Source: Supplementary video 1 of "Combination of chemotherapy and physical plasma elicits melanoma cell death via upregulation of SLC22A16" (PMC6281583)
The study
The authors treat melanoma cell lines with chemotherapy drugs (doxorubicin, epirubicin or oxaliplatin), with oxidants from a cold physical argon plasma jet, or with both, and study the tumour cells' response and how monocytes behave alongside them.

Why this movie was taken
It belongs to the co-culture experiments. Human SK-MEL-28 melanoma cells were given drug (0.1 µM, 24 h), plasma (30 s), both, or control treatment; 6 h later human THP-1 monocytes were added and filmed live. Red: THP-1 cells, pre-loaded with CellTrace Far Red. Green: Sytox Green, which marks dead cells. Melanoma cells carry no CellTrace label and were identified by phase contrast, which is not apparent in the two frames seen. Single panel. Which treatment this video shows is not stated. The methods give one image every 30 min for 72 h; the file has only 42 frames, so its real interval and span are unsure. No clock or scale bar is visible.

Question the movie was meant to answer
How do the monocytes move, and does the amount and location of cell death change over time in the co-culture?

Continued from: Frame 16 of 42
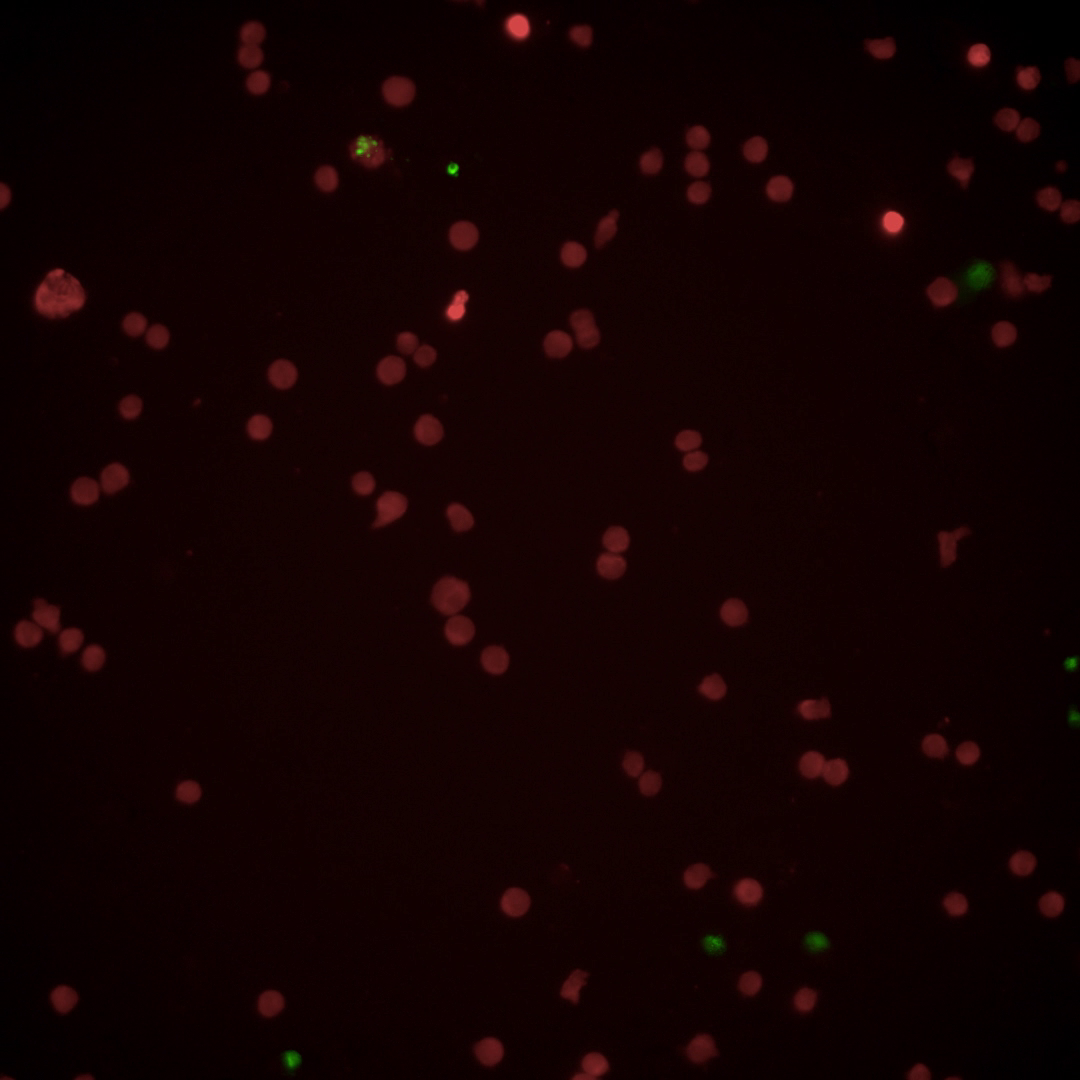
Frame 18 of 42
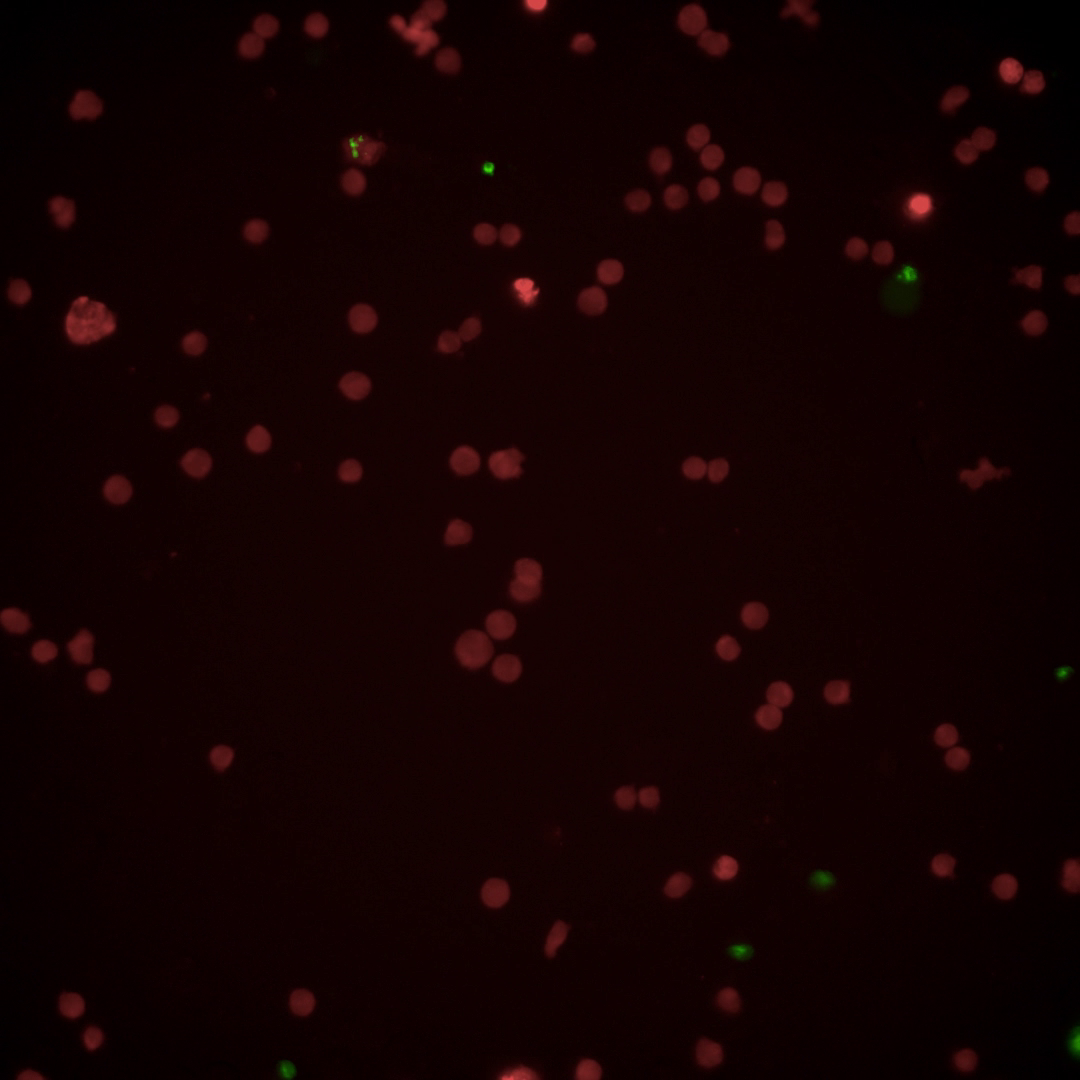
The Sytox-positive body at the upper right now has the form of a cell in late necrosis: bright clumps sit at the edge of a large, round, faintly stained balloon. This fits condensed chromatin beside a swollen bleb holding leaked nucleic acid, though an out-of-focus neighbour could look similar. It holds no CellTrace and is wider than most monocytes, which would fit a melanoma cell, but a monocyte that had leaked its label and swollen could look the same. The corpse moved about three cell widths, leaving the ragged monocytes behind. The round monocyte on its other side has probably divided, and its two suspected daughters stay nearby without touching it.

The giant-monocyte corpse keeps only a few Sytox spots; one monocyte has edged into contact, without visible uptake. The other giant still excludes Sytox, and the upper corpse has become three-lobed.

Meanwhile, monocytes joining at the top centre have built a loose group of about nine with no Sytox-positive body inside, again separating clustering from visible death. Another Sytox-positive body at the lower right margin may simply have drifted in.

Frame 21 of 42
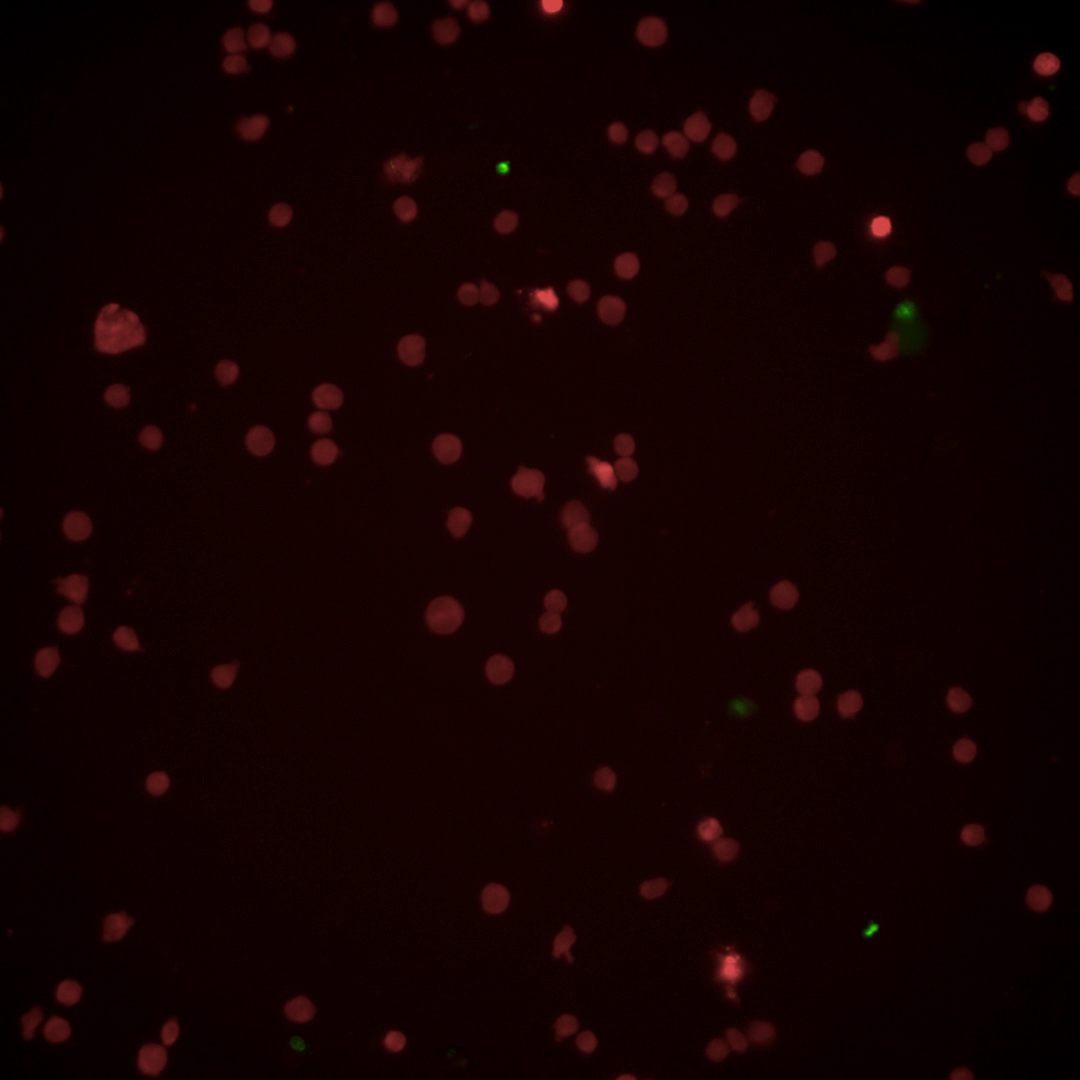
One monocyte has now reached the necrotic corpse at the upper right, the best approach so far. An elongated crawler came in from the left, closed the gap stepwise and now curves against the swollen bleb, consistent with adhesion to it. No Sytox signal lies clearly inside the monocyte, so uptake is not shown, and one arrival could still be chance.

The upper monocyte corpse is shedding bright CellTrace granules, probably apoptotic fragments. The giant corpse has lost nearly all its Sytox signal but keeps a dim CellTrace shell, so fading dye here means DNA loss rather than clearance. The surviving giant still excludes Sytox.

A bright-cored, ragged cell, perhaps the lost phagocyte candidate, has moved up from the lower edge. Its granular outline resembles the fragmenting corpse, so a living carrier and a transported corpse both remain possible.

Beside the large round monocyte, one neighbour has probably divided. An intense, two-part Sytox body at the lower right could be a shifted remnant or a new death; overall, death has not clearly risen.

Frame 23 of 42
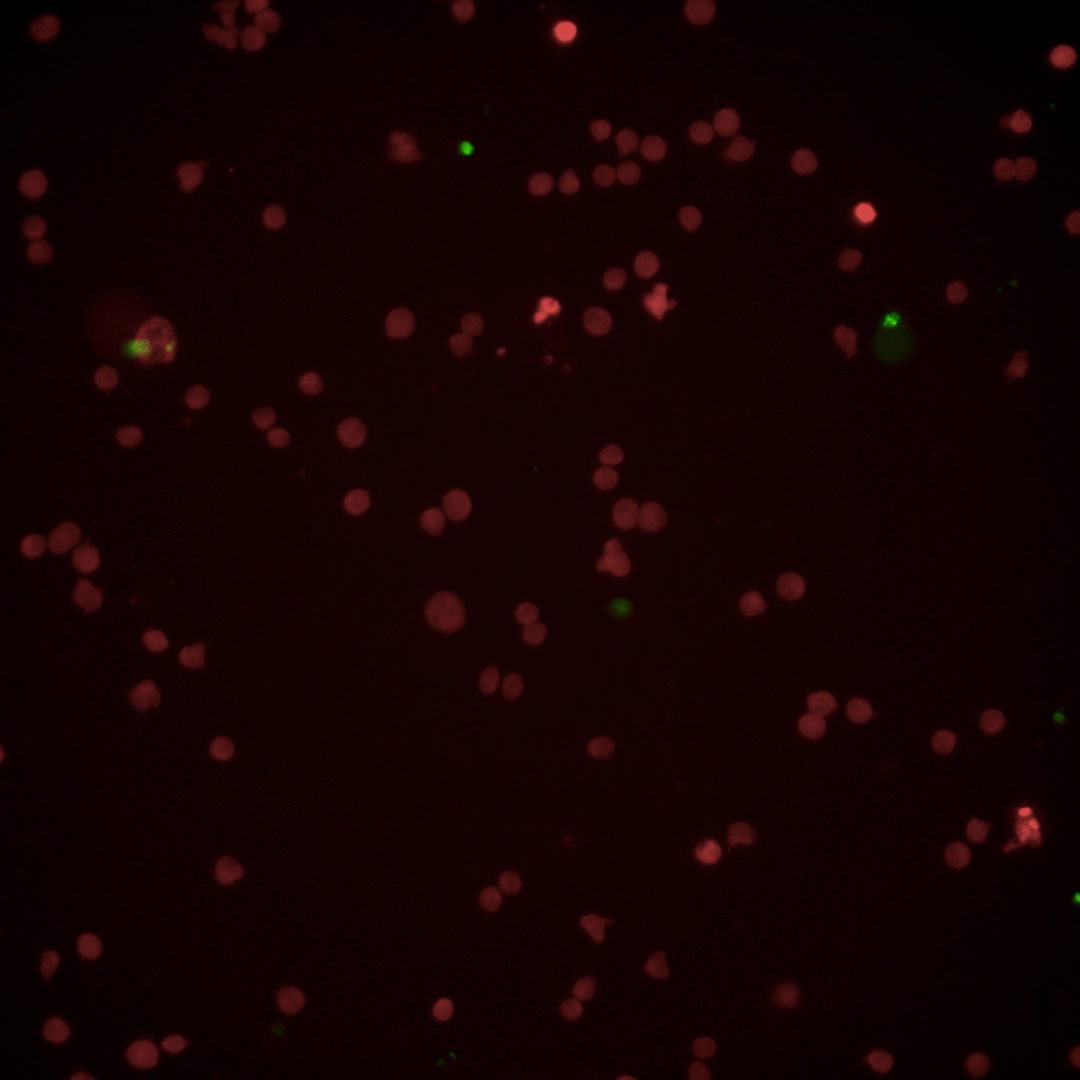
The surviving giant monocyte has died, so both oversized, mottled cells have now ended in membrane failure. Within one frame a wide, faint CellTrace balloon swelled from its side and a Sytox patch appeared at the junction; the Sytox then brightened and a second spot emerged as the mottled body shrank. This fits lytic death, with cytosol diluted into a swelling bleb and dye reaching exposed chromatin, perhaps after failed divisions. The balloon-and-clump form resembles the upper-right corpse, which lacks CellTrace.

The monocyte that touched that corpse withdrew within a frame and left nothing visibly engulfed, weakening recruitment there. The upper monocyte corpse likewise lost a brief visitor and keeps fragmenting.

Ordinary monocytes still proliferate: three large round cells, at the left, centre and below, have each been replaced by a close, smaller pair. The bright-cored, ragged cell, if the same, travelled far toward the right edge while reshaping its tails, favouring a living carrier over a passively moved corpse.

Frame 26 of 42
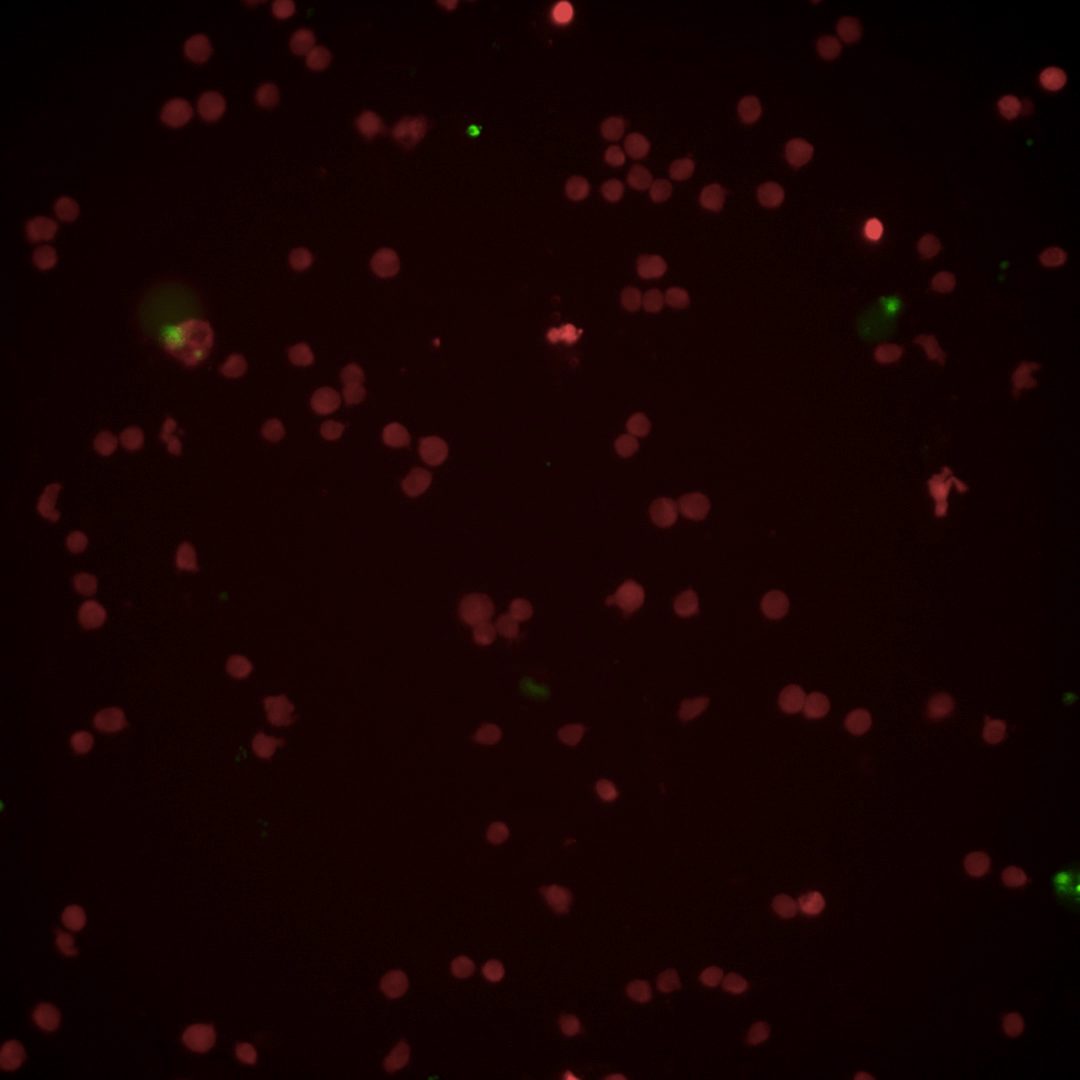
The second giant monocyte's death has moved from rupture to leakage. Its balloon starts with faint CellTrace, then loses it and takes on a weak Sytox haze, while the body shrinks around dark cavities. This fits labelled protein washing out as nucleic acid seeps into the bleb. A balloon can therefore change from CellTrace to Sytox with age, so the similar upper-right corpse could also be an old monocyte.

That corpse's bleb is shrinking. A bright, ragged crawler passed just below it and continued on; a different monocyte now lies against it, without visible uptake. The comma-shaped Sytox remnant near the centre has moved about four cell widths, probably carried.

The large round monocyte beside the upper corpse has probably divided. The one near the centre, about one and a half times the ordinary width, has apparently divided abnormally: it gave way within one frame to three smaller, touching cells of about the same total CellTrace, and one frame later a large cell with only one small companion lay in their place. This fits a three-way division in which two daughters fused back, although overlap could mimic it. In other tumour lines, cells made polyploid by failed cytokinesis often divide into three or more (PMC6721694). The larger Sytox body at the right margin may only be entering view.

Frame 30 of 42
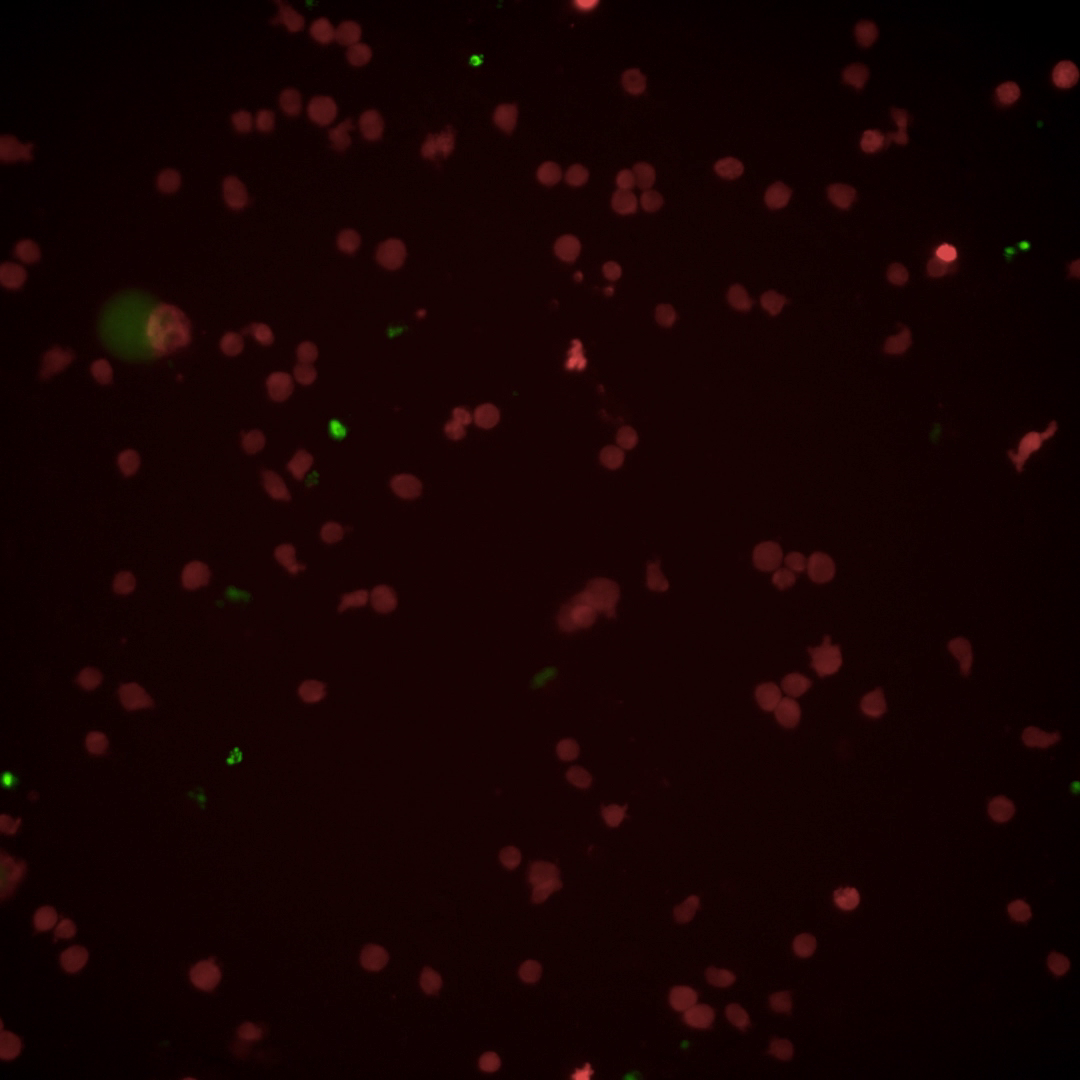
Visible death has begun to rise. Apart from small specks, Sytox-positive bodies have gone from about six to about fourteen over these four frames, after staying at five to nine before. An intense Sytox body without CellTrace appeared abruptly left of centre, either a new death or arriving debris. Some others entered at the margins, and several existing remnants are brighter, perhaps from refocusing, so the number of new deaths is smaller than the count suggests.

The second giant's corpse is emptying its nucleic acid into its bleb: the balloon has enlarged and its Sytox haze strengthened while the bright spots in the body disappeared, as expected if fragmented chromatin is dispersing. The upper-right corpse vanished within one frame. The ragged monocyte near it stayed behind without internal Sytox, so detachment or drift is likelier than engulfment.

A condensed, Sytox-negative monocyte at the upper right has stayed with a dimmer monocyte for about three frames, the partner shifting around it as both moved. This suggests adhesion and resembles the earlier bright-core pair, but engulfment is not shown. The bright, ragged crawler keeps extending and reshaping its tails, again favouring a living cell. The upper monocyte corpse sheds a trail of CellTrace granules, with no evident clearance by neighbours.

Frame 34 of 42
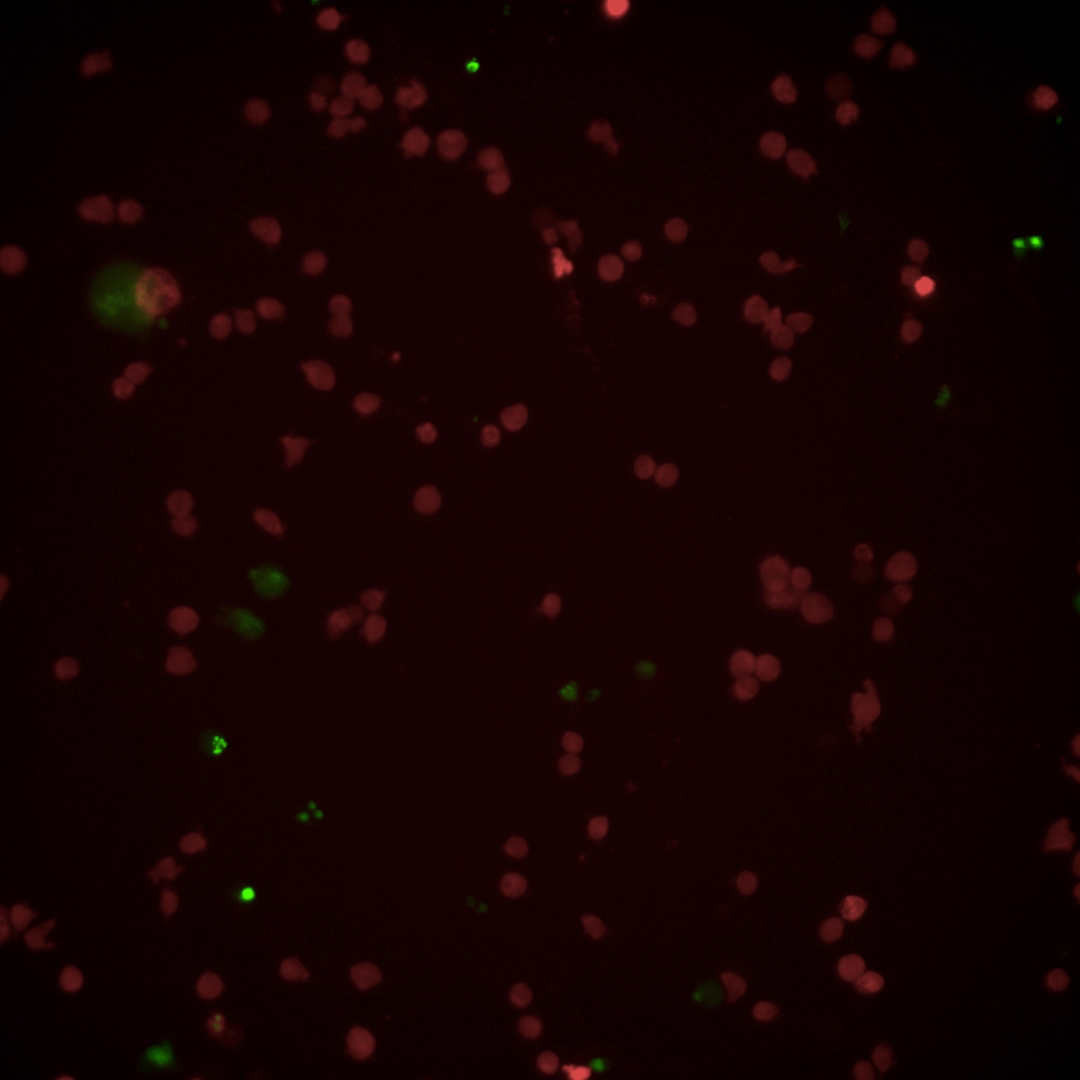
Death keeps accumulating: Sytox-positive bodies, apart from small specks, now number about eighteen against fourteen at frame 30. Several of those without CellTrace, mostly in the lower half, become broader, dimmer and granular, so dead nuclei are also dispersing. The intense body left of centre did so while moving about six cell widths and growing a balloon, favouring a recently permeabilised nucleus. Beside it, a dim monocyte stretched to more than three cell widths for three frames and then lost that form, without visible uptake. The second giant's Sytox-filled bleb has turned granular and its haze has faded, perhaps as it collapses.

At the upper right and right, dim CellTrace spheres now sit among the monocytes, some against compact ones, with little or no Sytox. They resemble the giant's bleb when it first formed, so these may be monocytes early in lytic death. At the lower left, a monocyte gained small Sytox spots, so it is dying or holding debris, and an intense Sytox body appeared nearby in the last frame.

The condensed monocyte at the upper right looked partly wrapped by its partner but now sits at its edge, weakening engulfment. The large central cell moved right and still lies in a cluster with smaller cells, so an incomplete division remains a good explanation for it and simple overlap a weaker one.

